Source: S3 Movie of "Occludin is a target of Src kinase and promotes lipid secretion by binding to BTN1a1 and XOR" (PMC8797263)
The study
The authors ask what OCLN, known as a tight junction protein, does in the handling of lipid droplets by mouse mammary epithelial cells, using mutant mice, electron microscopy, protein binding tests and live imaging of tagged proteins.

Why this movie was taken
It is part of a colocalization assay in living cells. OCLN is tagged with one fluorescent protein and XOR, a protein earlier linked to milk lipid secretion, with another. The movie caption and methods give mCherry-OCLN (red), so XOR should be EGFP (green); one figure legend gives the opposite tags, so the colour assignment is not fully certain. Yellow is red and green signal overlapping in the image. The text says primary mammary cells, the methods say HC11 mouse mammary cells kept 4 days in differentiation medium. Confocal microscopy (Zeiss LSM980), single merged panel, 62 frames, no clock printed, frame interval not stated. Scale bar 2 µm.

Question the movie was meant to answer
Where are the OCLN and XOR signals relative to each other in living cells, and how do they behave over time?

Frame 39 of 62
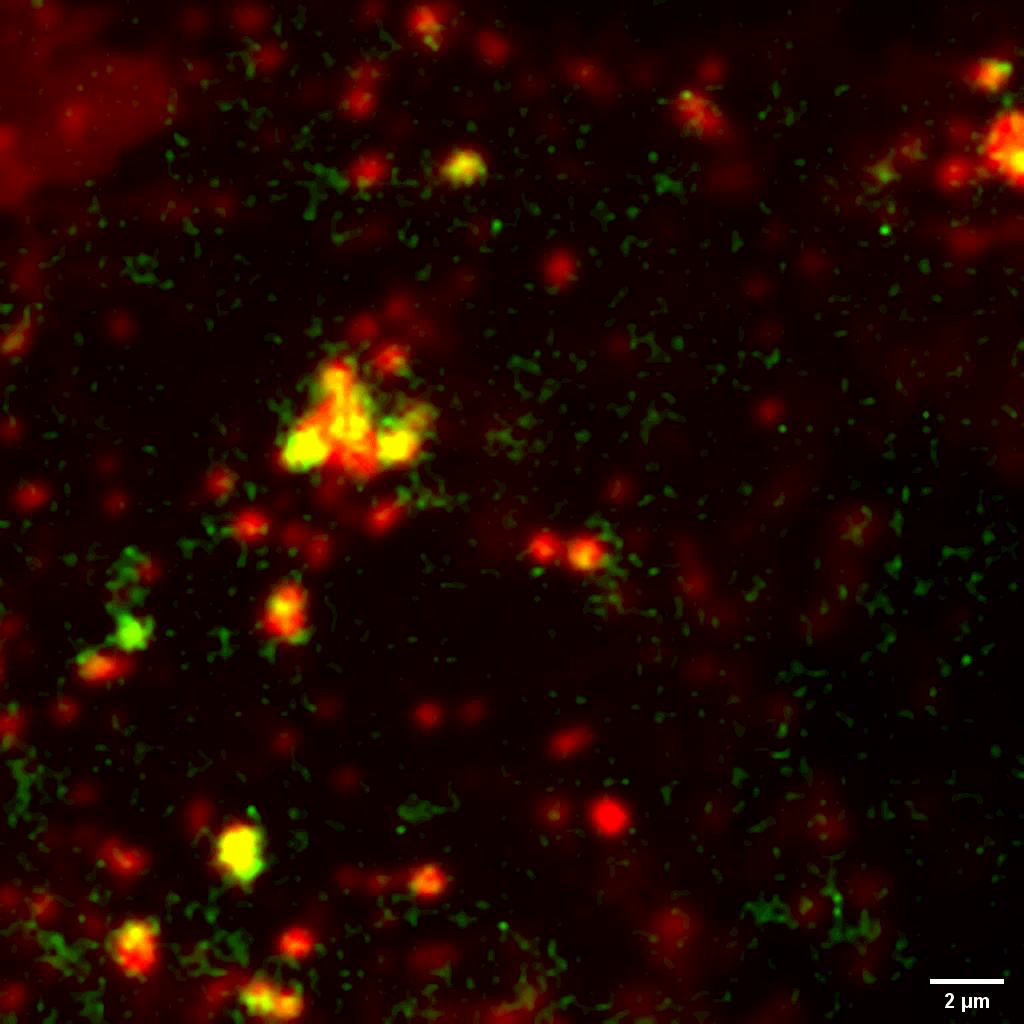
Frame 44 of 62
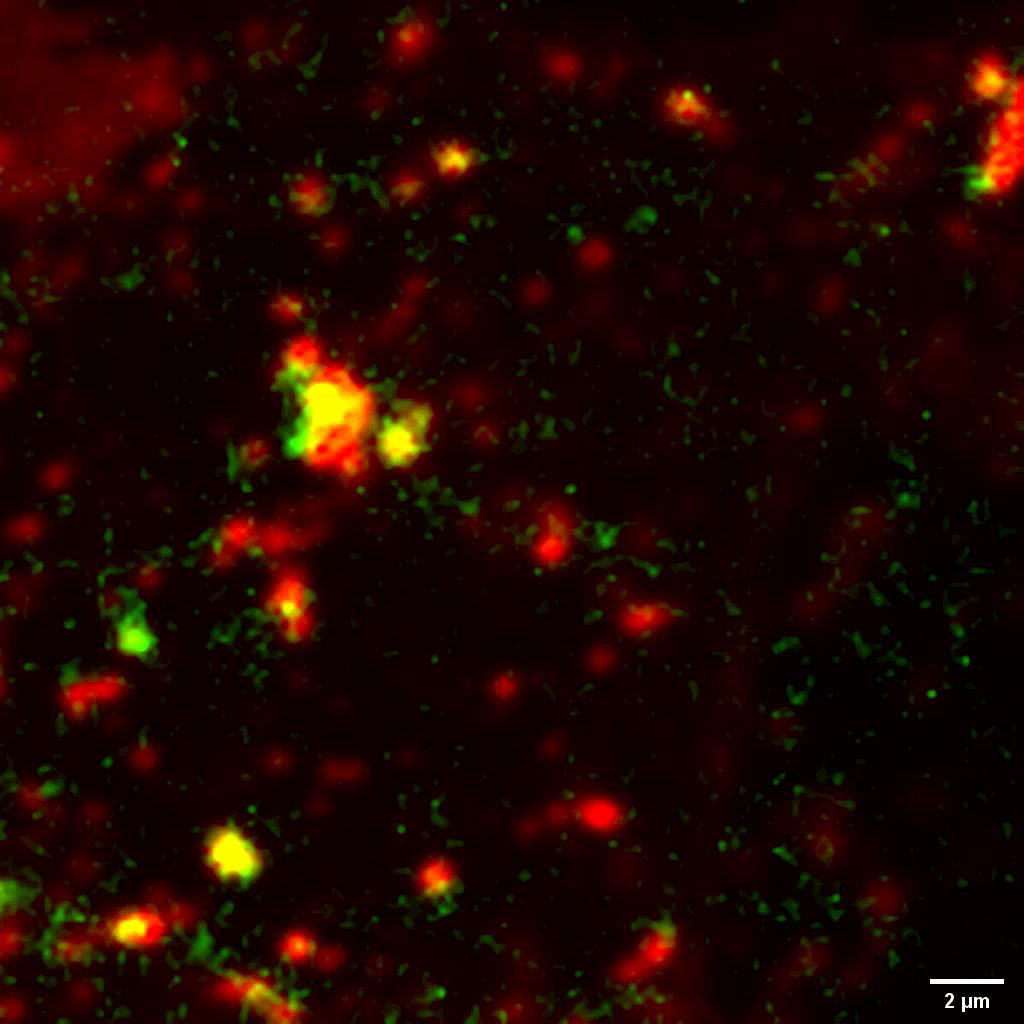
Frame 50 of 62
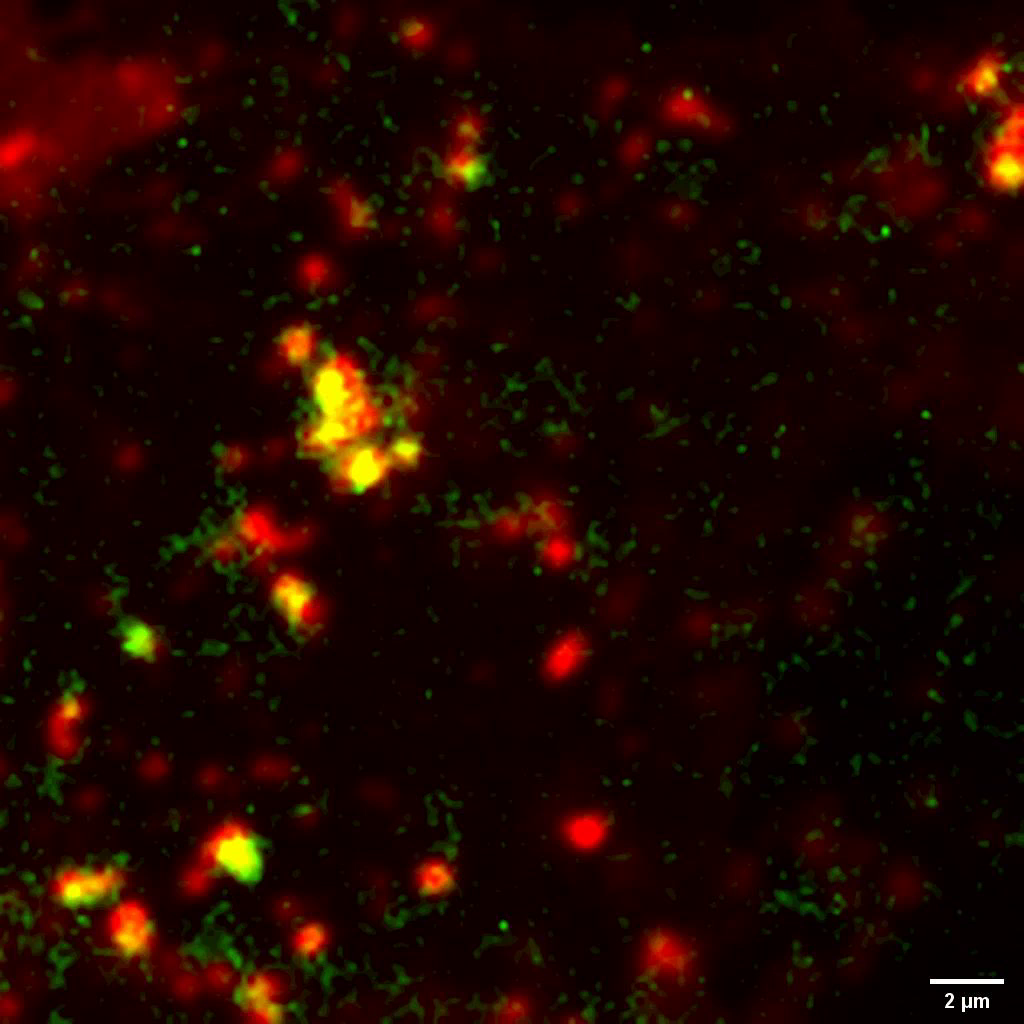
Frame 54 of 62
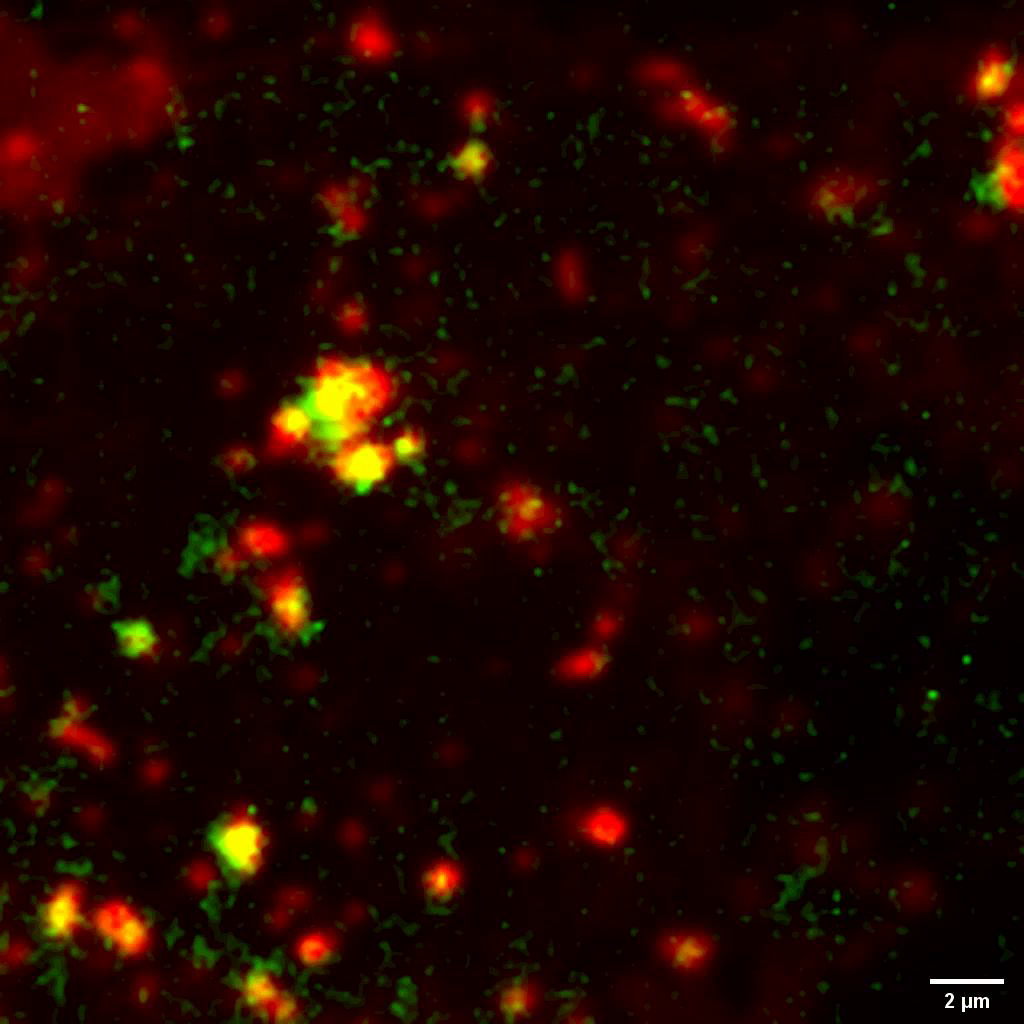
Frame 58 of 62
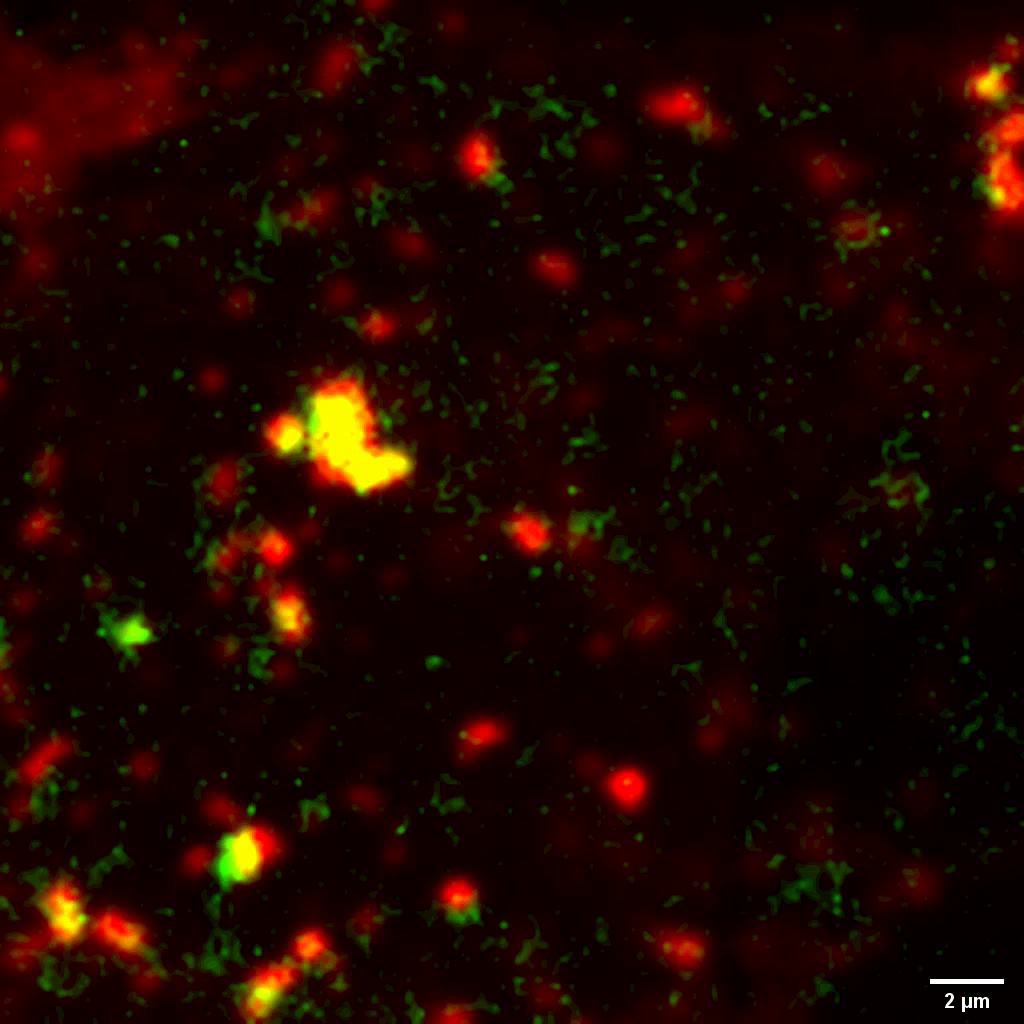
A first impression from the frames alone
An OCLN rod keeps XOR at one end, and that end trails as the rod moves. Seen: in the close-ups of frames 49, 50, 51, 53 and 54 this OCLN body is a bent rod about 2 µm long, with XOR concentrated at its upper end while the rod bends and shifts. The rod creeps downward, away from the still XOR-rich body, so XOR is at the rear for most of this stretch. Inference: the notes explain most offsets by OCLN being imaged before XOR, which puts XOR ahead of the motion. That cannot easily give a lasting rear cap on a slow body. A real XOR domain at one end of an OCLN tubule, or an XOR vesicle tethered to its end, fits better. It would mean the two proteins can be sorted within one membrane structure. A chance neighbour remains possible.

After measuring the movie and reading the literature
Second milk-secretion protein marks one end of occludin rod
In one cell, one short occludin-rich rod carried a weak patch of the milk-fat secretion protein XOR at one end for ten frames, too far off-centre to be explained by the delay between the two colour images, but it is a single example and may simply be a short chain of small vesicles with different contents.

The deciding test, whether the rod is one membrane, cannot be run on this movie. What follows concerns one rod in one cell.

OCLN and XOR are reported to bind, and the paper says they colocalise and often migrate together. The first reader asked whether one OCLN rod keeps XOR at one end.

Seen: in 10 of 10 frames (45-54) an OCLN body 1.5-1.8 µm long has more green in its upper half, with the green centre 0.23-0.51 µm from the red centre along the axis and red nearly even. This holds in all 16 threshold and mask settings. XOR stays 0.04-0.44 µm from that end and 0.77-1.20 µm from the other. One frame alone proves nothing, but the displaced mask series matched only once in 4000.

Several results narrow the claim. 'Trailing' does not hold: XOR is behind in 6 of 9 incoming and 5 of 9 outgoing steps, and the offset is the same when the body is still. The state ends after frame 54, and XOR is then diffuse or at the other tracked end. One-sided green is common on other elongated OCLN bodies (43-60%), and simple persistence predicts about 0.04-1.6 runs this long, 0.14 at the default setting. It is the longest run in the movie, but it was picked by eye. S2 shows no run above 3 frames, with few usable bodies.

The reader was right that imaging delay is not the cause. Across 429 spot observations green leads by 0.19 of the next step, about 0.1 µm forward at most here, and neighbours rule out a large registration error.

Untested: the cause. A short chain of vesicles with different XOR content is my first choice (50%). The rod is as narrow as one punctum, has two faint red peaks in several frames, and a red bud separates at the XOR end. S2 and S1 show vesicle clusters and bead chains. Against it, the dips are only 2-10%, bending is smooth, and the bud kept almost no XOR. A continuous tubule with an XOR domain stays open (30%).

The nearest paper I opened is the source. Its Fig 6F shows round particles, Fig 5 fixed OCLN spots on fat globules, and S1 Table partial overlap, Manders 0.44/0.40. None shows a polarised rod. Cargo segregation on endosomal and TGN structures is known generally (abstracts). What is new is one example: a modest lead needing a membrane marker and simultaneous or super-resolution imaging.

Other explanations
(a) One continuous OCLN tubule with an XOR domain, about 30%. For: smooth bending, weak bead dips, XOR near the same end for 10/10 frames through a 1.16 µm displacement, bud lacking XOR. Against: bud separation, loss of polarity after f54, unresolved width, n = 1.
(b) XOR vesicle or out-of-focus XOR patch docked at the end or there by chance, about 15%. For: green weak and noisy, beyond the red edge in several frames. Against: co-movement over ten frames, 1/4000 displaced matches (that null was not restricted to other OCLN bodies; for those see a check, where roughly 0.04-1.6 equally long runs are expected).
(c) Channel delay, <3%. A small lag is real: over 429 spot observations green is ahead by 0.19 of the next step (95% CI 0.13-0.26). It predicts about 0.1 µm forward here; observed 0.4-0.5 µm, backward on both large steps, present when still.
(d) Registration shift alone, <2%.
(e) Bleed-through: rejected; red halves equal, green halves very unequal.
(f) Green noise: unlikely over 10/10 frames and 16 settings.

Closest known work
Nearest opened: PMC8797263 (passages, Figs 5, 6, S4, S1 Table): same movie; reports partial OCLN/XOR colocalisation and co-migration. Left as new: one rod in which XOR sits near one end for ten frames.
PMC4244031 (opened, passages): occludin endocytosis, recycling and secretory trafficking in MDCK by biotinylation and fixed-cell colocalisation; no XOR and no two-colour live rods in the passages read.
PMC9500548 (opened, passages): XOR and BTN at lipid droplet/apical membrane contacts in mammary cells; different compartment; no occludin passage returned.
PMC6733968 (abstract only): two-colour STORM, segregated adaptors on elongated TGN/endosome structures; same general principle, different proteins.
PMC8265274, PMC11554844 (abstracts only): cargo segregation and tubulo-vesicular endosomal subdomains. No live study of OCLN with XOR found.

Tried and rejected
Channel lag: real but too small and in the wrong direction. Registration and bleed-through: rejected. Background polarity per frame: one frame proves nothing. One-site time-shift null: mixed at f46 and f48. Bud as the XOR vesicle: rejected. Persistence against other elongated OCLN bodies, rod excluded: rod is the longest run in all ten S3 settings (9-10 frames; the 8 in a check came from a stricter edge limit), but up to 1.6 such runs are expected at the least favourable setting, so I lowered interest and probability. S2 runs: too few pairs. Phase correlation suggested a 4.9 px red shift at two frames; a nearby body showed no such jump. My earlier 2-20% for the bead dips was too generous; the profiles give 2-10%. Frame interval unknown, so no speeds.

